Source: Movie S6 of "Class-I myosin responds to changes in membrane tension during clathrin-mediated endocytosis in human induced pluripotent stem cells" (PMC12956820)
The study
The authors use genome-edited human induced pluripotent stem cells, growing as colonies, to ask what the class-I myosin Myosin1E (Myo1E), a motor that can bind both actin filaments and the plasma membrane, does in clathrin-mediated endocytosis, and whether membrane tension matters. Tension is raised by diluting the medium (hypotonic shock).

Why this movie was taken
It is the 300 mOsm (isotonic, no shock) condition of the osmotic series; medium of unchanged osmolarity was added, and imaging began about 10 s later. Cells are otherwise wild type and express three tagged proteins at endogenous levels. Four panels, left to right: AP2-RFP (endocytic coat marker), Dnm2-GFP (dynamin2, the scission factor), Myo1E-JF635 (HaloTag with dye), each in grey, then the merge (AP2 magenta, Dnm2 green, Myo1E cyan). TIRF microscopy, so only fluorescence at or near the bottom membrane is seen. One frame per second for 5 min, played at 10 frames per second; clock (min:s) and 5 µm scale bar in the merge.

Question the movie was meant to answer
At 300 mOsm, how is Myo1E distributed at the bottom membrane over time, and how does its signal relate to AP2 and Dnm2 spots?

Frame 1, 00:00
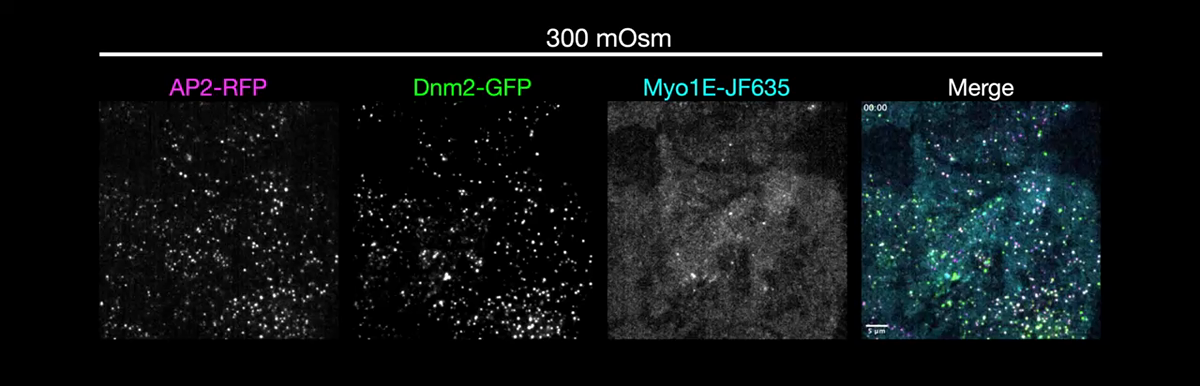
These human stem cells are internalising patches of their bottom membrane by clathrin-mediated endocytosis, and many sites are caught at different stages. In this pathway AP2 links clathrin to the membrane and cargo as a pit forms; dynamin2 accumulates mainly late and cuts the neck of the pit, usually within a minute or two of initiation. Branched actin can help bend and pinch the membrane, more so when tension is high. Myo1E, whose motor head binds actin and whose tail binds acidic lipids and, from other work, dynamin, could couple that force to the membrane. This isotonic condition sets the baseline: what Myo1E does when tension has not been raised.

At the start, AP2 forms scattered diffraction-limited spots, densest beneath one part of the colony, and many coincide with Dnm2, consistent with maturing pits. Other spots are mostly AP2, probably earlier sites, or mostly Dnm2, which may be late sites or non-clathrin pools. Myo1E is instead largely a diffuse haze across the adherent membrane, richer along an oblique band that may be a cell margin or overlap, with only a few distinct puncta. Most AP2 and Dnm2 sites therefore carry no Myo1E clearly above that background, though one frame cannot exclude brief recruitment.

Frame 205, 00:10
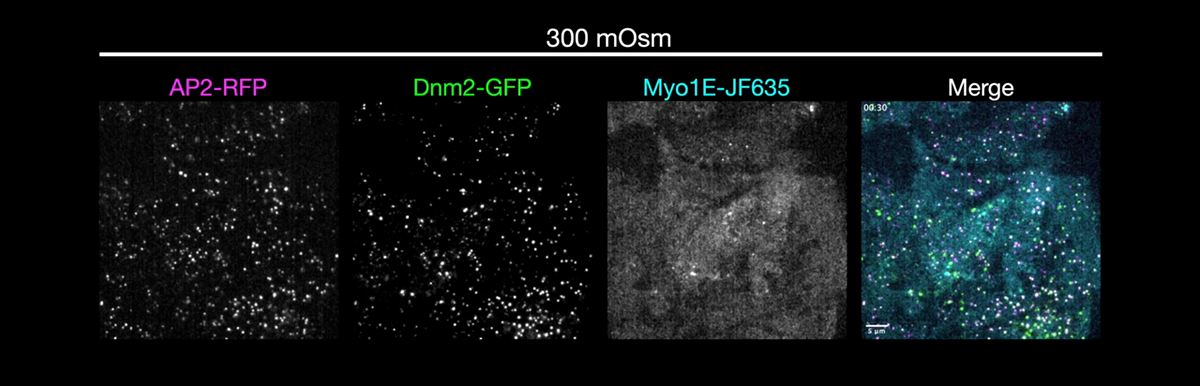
By 00:30 on the movie's clock, endocytosis continues at a steady baseline, with no general recruitment of Myo1E to pits. About four in five AP2 sites and two in three Dnm2 sites of the opening frame are still occupied, as expected when pits take tens of seconds or more to mature. Most show no Myo1E above the haze, so isotonic pits probably need little of this motor, although weak or brief recruitment could be hidden.

The exceptions cluster along the oblique band. The Myo1E spot at its lower end stays bright while its own Dnm2 rises about threefold, from weak at 00:00 to strong by 00:20, with modest AP2 close by. The motor is therefore there before most of the dynamin, which suits a site already holding actin or membrane that then gathers dynamin, perhaps through the Myo1E tail. A large irregular Dnm2 patch right beside it shrinks over the same time and carries no clear Myo1E, so it was probably a separate cluster of sites or a non-clathrin structure.

A short Myo1E streak with almost no Dnm2 or AP2 lies next to this spot, brightest near 00:21. It is more likely a membrane fold or a line of cortical actin than a pit.

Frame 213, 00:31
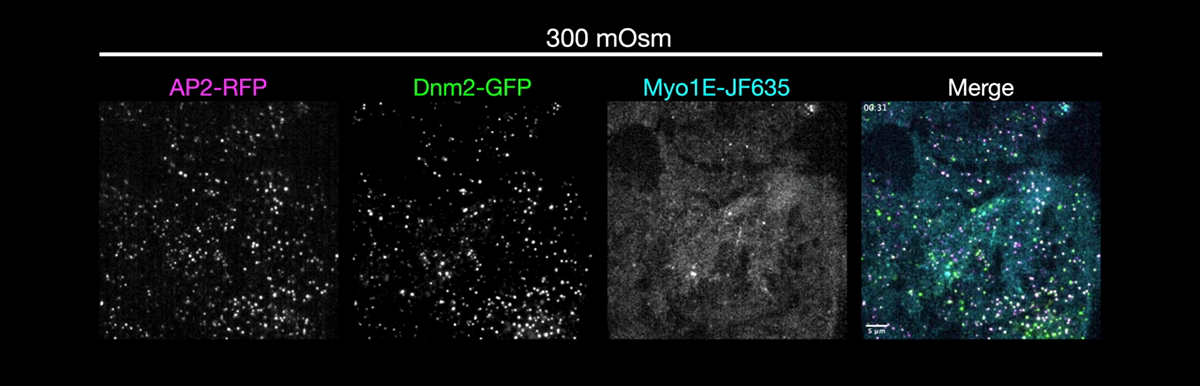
Endocytosis shows no resolvable change over this step, which is only about one second on the movie's own clock (00:30 to 00:31). About 96% of AP2 and Dnm2 spots keep their places, as expected when pits take tens of seconds to mature, and most still lack Myo1E above the haze.

The Myo1E haze drops by about a fifth, but this is the end of a brightening that lasted roughly one second and covered the whole field, including the nearly motor-free gaps between cells. It is an imaging fluctuation and not motor leaving the membrane.

Thin Myo1E streaks run below the oblique band. They do not follow the AP2 or Dnm2 spots, which fits a pool tied to cortical actin or a membrane fold rather than coated pits; this is a guess, because actin is not labelled. The bright Myo1E cluster at the band's lower end persists with Dnm2 on it.

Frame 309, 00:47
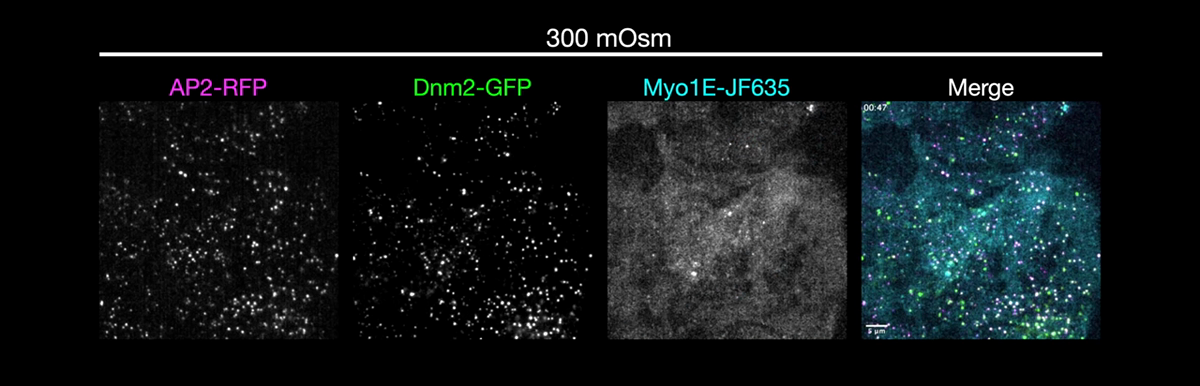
Myo1E separates here into a stable pool and a short-lived one, while baseline endocytosis carries on without drawing the motor to most pits. The cluster at the lower end of the oblique band and one punctum near its cleft-facing edge hold for the full 16 s. Both sit on strong Dnm2 spots, the edge one with almost no AP2, so this lasting pool seems tied to dynamin-bearing membrane that is not a typical coated pit. A few isolated spots also hold their places but show hardly any Dnm2 or AP2; they could be motor on long-lived cortex, or dye stuck to the glass.

By contrast, several puncta flare along the cleft-facing edge near 00:33 to 00:35, beside small Dnm2 spots, and have mostly gone two seconds later. That is fast for a whole coated-pit lifetime; it could be a late actin burst at pits or brief ruffling of a cell margin.

The thin Myo1E streaks also break up within seconds, making stable actin bundles less likely than transient folds or short-lived actin. The cleft stays in place, so it is probably real cell geometry.

AP2 and Dnm2 sites remain abundant as individual spots turn over, and most still lack distinct Myo1E.

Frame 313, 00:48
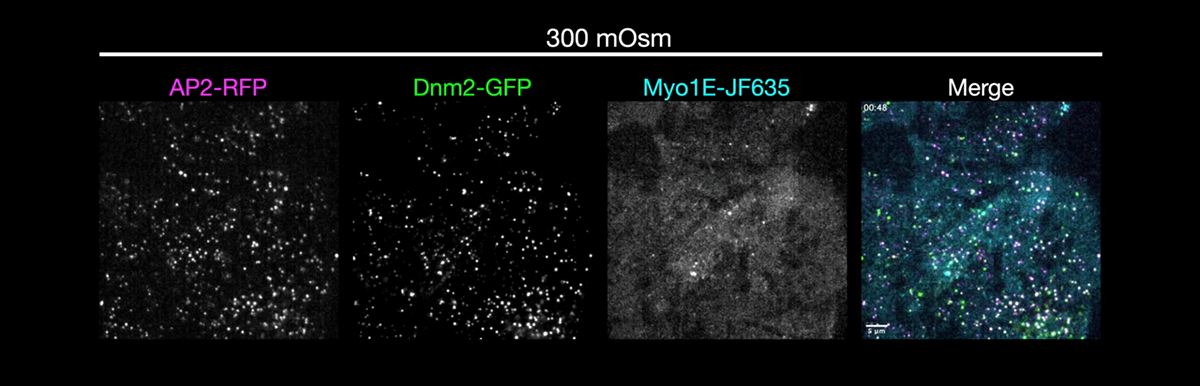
Endocytosis does not visibly advance over this one-second step: about 95% of AP2 and Dnm2 spots keep their places, and most still have no distinct Myo1E.

The stable Myo1E pool also holds. The bright cluster at the lower end of the oblique band and the punctum beside the cleft stay put on their Dnm2 spots, and so do several isolated puncta that lack both coat and dynamin. A further compact Myo1E cluster, with Dnm2 spots in it, sits at a cell margin near the field's upper edge, beside a Myo1E-poor gap, and has been there since the start.

The diffuse Myo1E haze dims at once across all the cells while the bright puncta persist. As at 00:31, this ends a brightening of about one second over the whole field, so it is an imaging fluctuation rather than motor release from the cortex. The band remains richer in Myo1E than its surroundings through it, so that regional difference is real.

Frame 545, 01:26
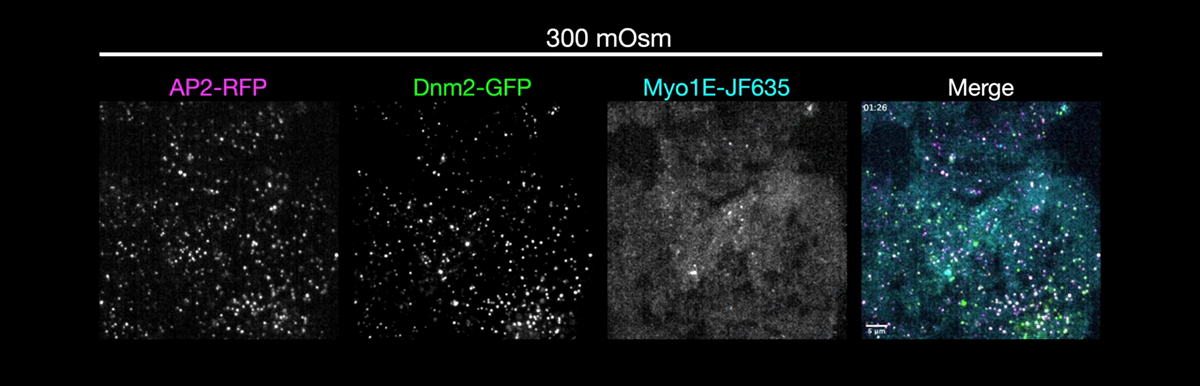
The cells keep internalising membrane at a similar pace, while Myo1E reorganises locally near the cell margin. Over these 38 s about a quarter of AP2 sites and a third of Dnm2 sites are vacated. Others, such as a bright AP2/Dnm2 pair above the cleft, persist throughout and are probably slow or stalled pits, or repeatedly used sites. Most sites still lack distinct Myo1E.

In the middle of the oblique band, Myo1E gathers into puncta and a short streak from about 01:08. The streak has no matching Dnm2 and probably marks a fold or a line of cortical actin. One punctum is different: at 01:11 to 01:14 Myo1E rises on a site that already carries steady AP2 and Dnm2, and it is still there at 01:26. This is motor arriving at a coated, dynamin-bearing site, with both coat and dynamin unchanged so far. In other work on human stem cells, branched actin assembles mainly at stalled pits (PMC9217951), so a stalled pit is a reasonable guess here.

The Myo1E cluster at the band's lower end stays bright over its Dnm2. A Dnm2-rich, AP2-poor spot grows on the band and gains Myo1E only from about 01:15, after the dynamin is already strong. An isolated Myo1E spot without Dnm2 vanishes in a single step near 01:14, as a lone dye would.

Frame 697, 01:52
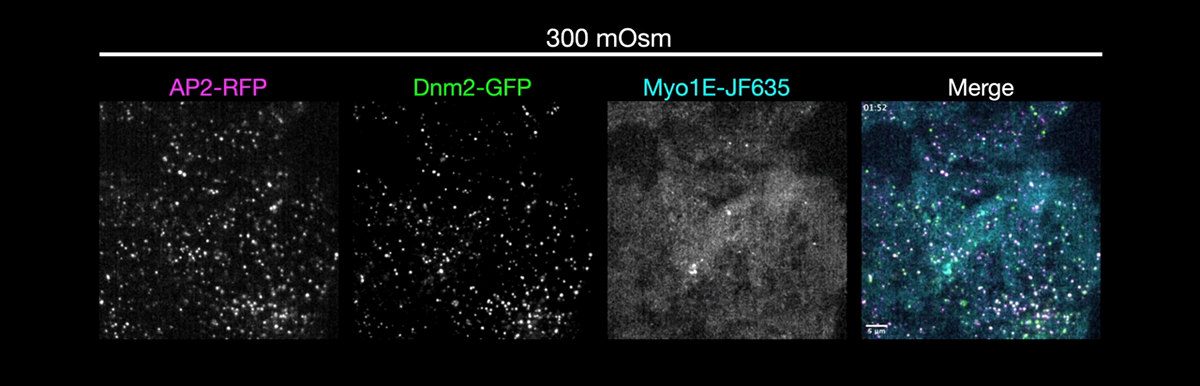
The Myo1E gathering in the middle of the oblique band proves temporary: its puncta and short streak thin out after 01:30 and are mostly gone by 01:43. At the coated site that gained the motor around 01:12, Myo1E fades between about 01:32 and 01:40, a stay of roughly 25 s, while AP2 and Dnm2 remain unchanged. The motor therefore came and went without completed uptake, as expected if it joined an actin patch at a stalled pit that then relaxed, or a fold passing over the pit.

Motor and dynamin also part in sequence at the Dnm2-rich, AP2-poor spot on the band: its Myo1E is lost near 01:35, and its Dnm2 falls by about half over the next 15 s. The larger Dnm2 patch below the lower cluster has no clear Myo1E and holds for most of the interval. The lower Myo1E cluster and the punctum beside the cleft stay bright, both with Dnm2.

Elsewhere AP2 and Dnm2 spots partly turn over, mostly without distinct Myo1E, so pit turnover continues as the band's motor pool falls.

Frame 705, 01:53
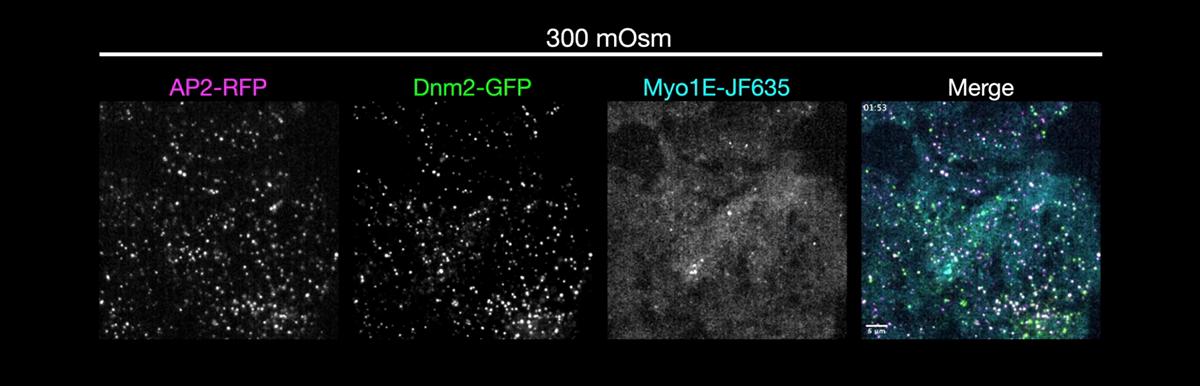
Endocytosis does not measurably advance over this one second: nearly all AP2 and Dnm2 spots stay put, and most still carry no Myo1E above the haze. The Myo1E cluster at the band's lower end and the punctum beside the cleft also hold, each still on its Dnm2 spot.

The changes in background are not cell behaviour. Myo1E and AP2 are both brighter over the whole field at 01:52 and fall back, and a faint, grainy Dnm2 signal rises at 01:53 and reports cytosolic or weakly bound dynamin that is normally too dim to show. Such rises last about a second and come at different moments for the different labels, so they are imaging fluctuations; they do not show motor leaving the cortex, membrane settling on the coverslip or a burst of scission.

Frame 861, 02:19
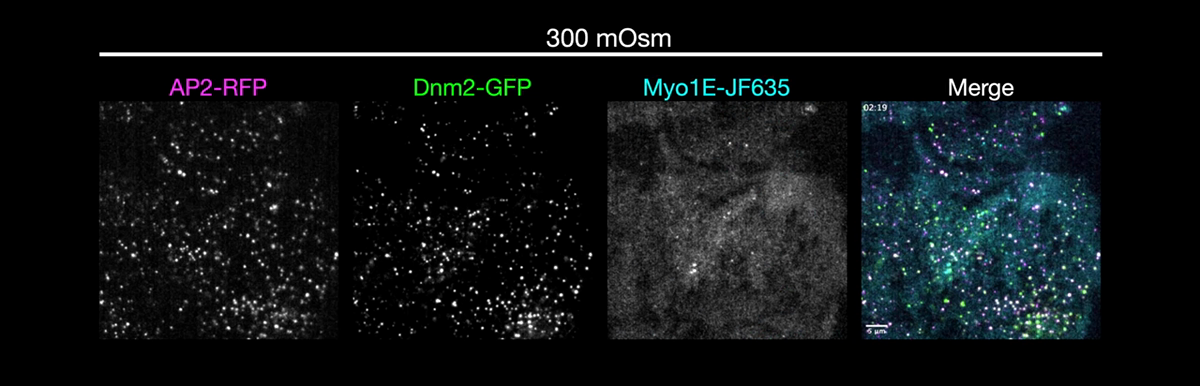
Myo1E keeps forming short-lived gatherings on the oblique band while its longer-lived pool stays put. Along the cleft-facing edge a single spot stands out near 02:06, then two or three puncta by 02:10 to 02:14, which weaken by 02:19. These puncta lie along a short row of Dnm2 spots that has little AP2, so dynamin-bearing membrane at this margin repeatedly holds the motor. Late pits that have lost most of their coat would look like this, and so would cortical actin patches or a fold that also collects dynamin; without an actin marker they cannot be separated.

Left of the band, an isolated Myo1E punctum brightens to a peak near 02:12 and weakens by 02:19, at a place where Dnm2 is slowly building up. The lower cluster, which carries Dnm2, and the isolated spots above the cleft, which have none, hold throughout.

AP2 and Dnm2 sites partly turn over, and most still lack distinct Myo1E, so baseline endocytosis continues without visible general recruitment.

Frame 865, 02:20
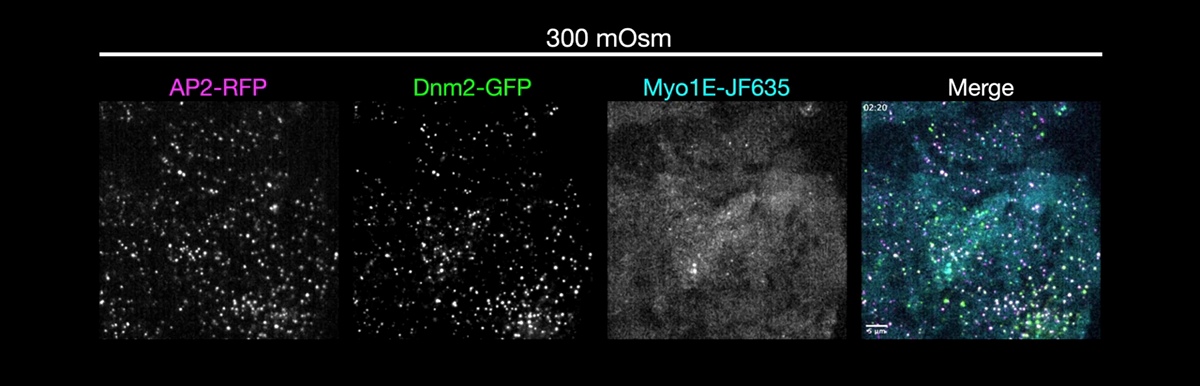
Endocytosis does not visibly advance over this one second. About 97% of AP2 and Dnm2 spots keep their places, including the dense group of sites beneath the band, and most still carry no Myo1E above the haze. The Myo1E cluster at the band's lower end holds too, over its own Dnm2. The two Dnm2-rich, AP2-poor patches farther below it remain without matching Myo1E, so accumulated dynamin is found with the motor at some places but is not enough to hold it everywhere.

Along the cleft-facing edge, faint Myo1E puncta still lie on small Dnm2 spots that have little AP2. They could be late pits that have lost most of their coat, or a non-clathrin membrane structure at the margin; one second cannot tell these apart.

The Myo1E haze is stronger across the whole field, without new discrete puncta. A rise this sudden and widespread is an imaging fluctuation rather than motor binding the cortex. The band's relative enrichment persists through it.

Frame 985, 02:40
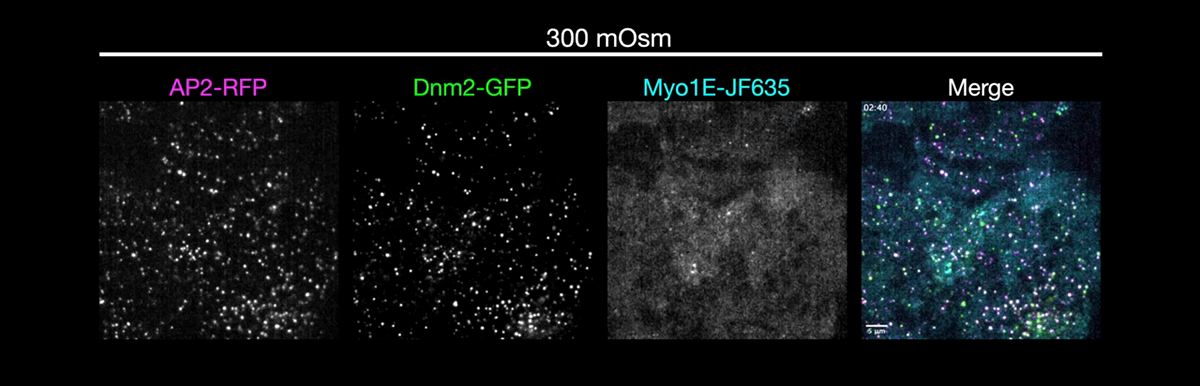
Myo1E arrives at one new dynamin site on the cleft-facing edge, while most endocytic sites still proceed without visible motor. Where a steady AP2 spot sat with little Dnm2, dynamin climbs from about 02:20 and is strong by 02:30 to 02:35; Myo1E joins there at about 02:27 to 02:30 and stays. Coat, dynamin and motor now overlap, in the order expected of a maturing pit that recruits actin late, though AP2 only dims and no uptake follows in this interval. It lines up with the other Myo1E and Dnm2 puncta of this margin, so a local actin or membrane-fold site that gathers both proteins remains possible.

The punctum beside the cleft and the two Myo1E puncta of the lower cluster persist, and all three carry Dnm2 with little AP2. Beside the lower cluster, an isolated Myo1E spot without AP2 or Dnm2 stays on until about 02:37 and then switches off, more like a blinking dye than motor recruited to a pit. The pair of spots above the cleft persists.

AP2 and Dnm2 spots partly turn over at an unchanged density, so baseline uptake continues.

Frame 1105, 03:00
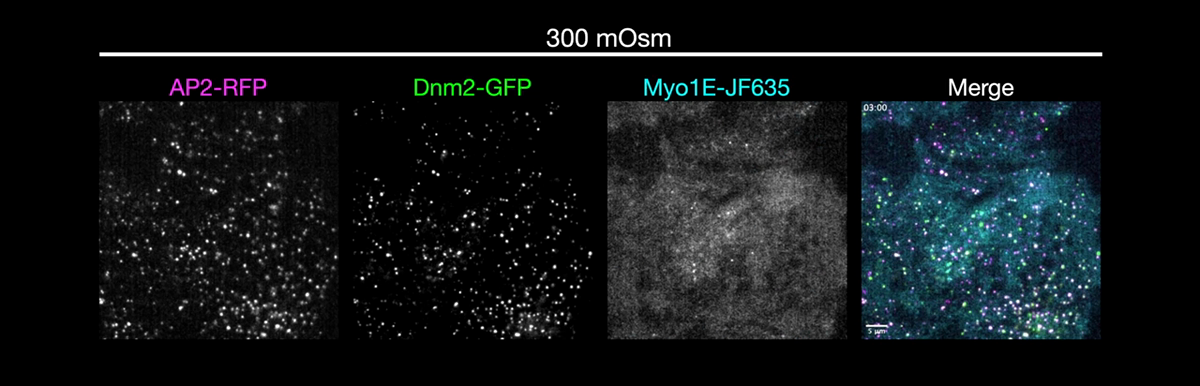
The Myo1E pool on the oblique band keeps remodelling, without becoming a general feature of endocytic sites. The punctum beside the cleft weakens between about 02:43 and 02:55 and recovers. Two or three puncta line the cleft-facing edge at 02:53, on Dnm2 spots, and short streaks appear around 02:56. The simultaneous brightening of the haze at 03:00 covers the whole field for about a second and is not motor binding.

The lower cluster is not static. Its lower punctum fades almost into the haze by 02:55 and is back by 03:00, while the Dnm2 on which it sits stays strong throughout. The motor thus exchanges at a site that dynamin holds continuously, so presence of dynamin does not fix the amount of motor.

Beside it, one isolated spot stays fixed and another is off from about 02:42 to 02:48 and on again by 02:55. Neither carries AP2 or Dnm2, and such abrupt switching at one place fits blinking or stuck dye better than repeated recruitment.

AP2 and Dnm2 spots partly turn over at similar density, mostly without distinct Myo1E, so baseline uptake continues.

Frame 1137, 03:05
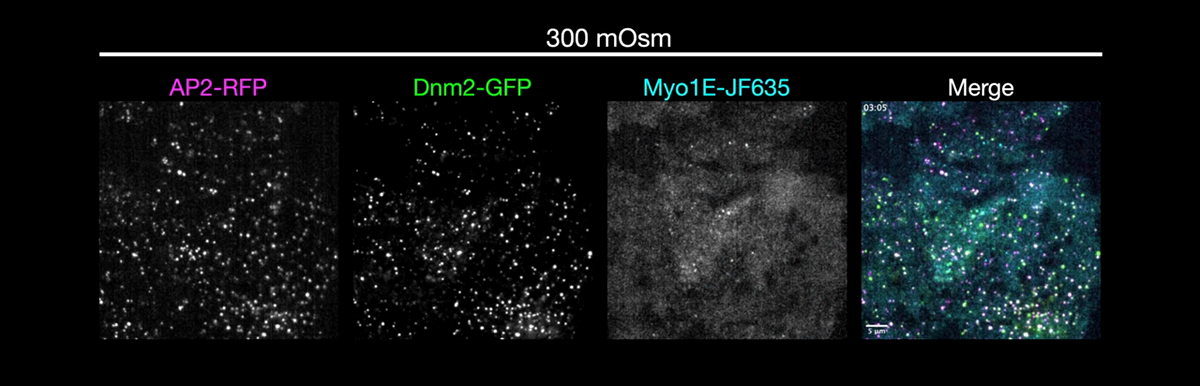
Myo1E on the oblique band shifts toward the cleft-facing edge over these five seconds, while the coated pits hardly change. Nearly all AP2 and Dnm2 spots keep their places, as expected over an interval much shorter than most pit lifetimes, and most still lack distinct Myo1E.

The puncta seen farther down the band at 03:00 fade within a few seconds. One or two puncta at the cleft-facing edge remain, and by 03:04 to 03:05 a thin Myo1E streak runs from them along that edge toward the band's upper end. Motor probably follows a brief line of cortical actin there, or a fold entering the TIRF field. The lower cluster weakens further but does not vanish, consistent with motor exchange at a lasting site.

The grainy Dnm2 signal around the band and the dense group of sites rises by 03:02, falls by 03:03 and returns at 03:05, without a matching AP2 change. Flicker this fast again favours imaging fluctuation over dynamin recruitment.

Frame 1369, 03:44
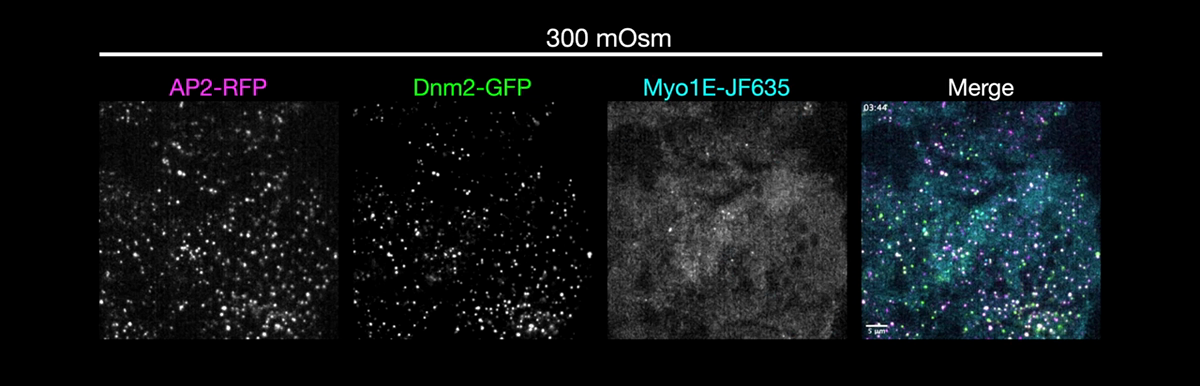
Myo1E gathers at the cleft-facing edge of the band and leaves the lower cluster, while baseline endocytosis continues. By 03:28 to 03:31 a compact group of bright puncta stands at the edge, persisting more weakly to 03:44. Each main punctum lies on a small Dnm2 spot, most of them with little AP2. They could be late, largely uncoated pits with an actin burst, but recurrence at one margin fits a local cortical actin or membrane-fold site at least as well.

At the lower cluster motor and dynamin leave together. The upper punctum loses its Dnm2 over about 03:05 to 03:20, and its Myo1E drops at about 03:10 to 03:15. The lower punctum keeps both until about 03:25, then loses most Myo1E by 03:35 and about half of its Dnm2. This shared loss suggests that the two proteins belong to the same structure there, although AP2 is too weak to call it a coated pit. Just below, a Dnm2-rich, AP2-poor patch spreads by 03:24 to 03:37 without matching Myo1E, so dynamin alone does not predict the motor.

Left of the band, Myo1E rises strongly at about 03:33 next to Dnm2 that has been building for over a minute.

Elsewhere, AP2 and Dnm2 spots partly turn over at similar density, mostly without distinct Myo1E.

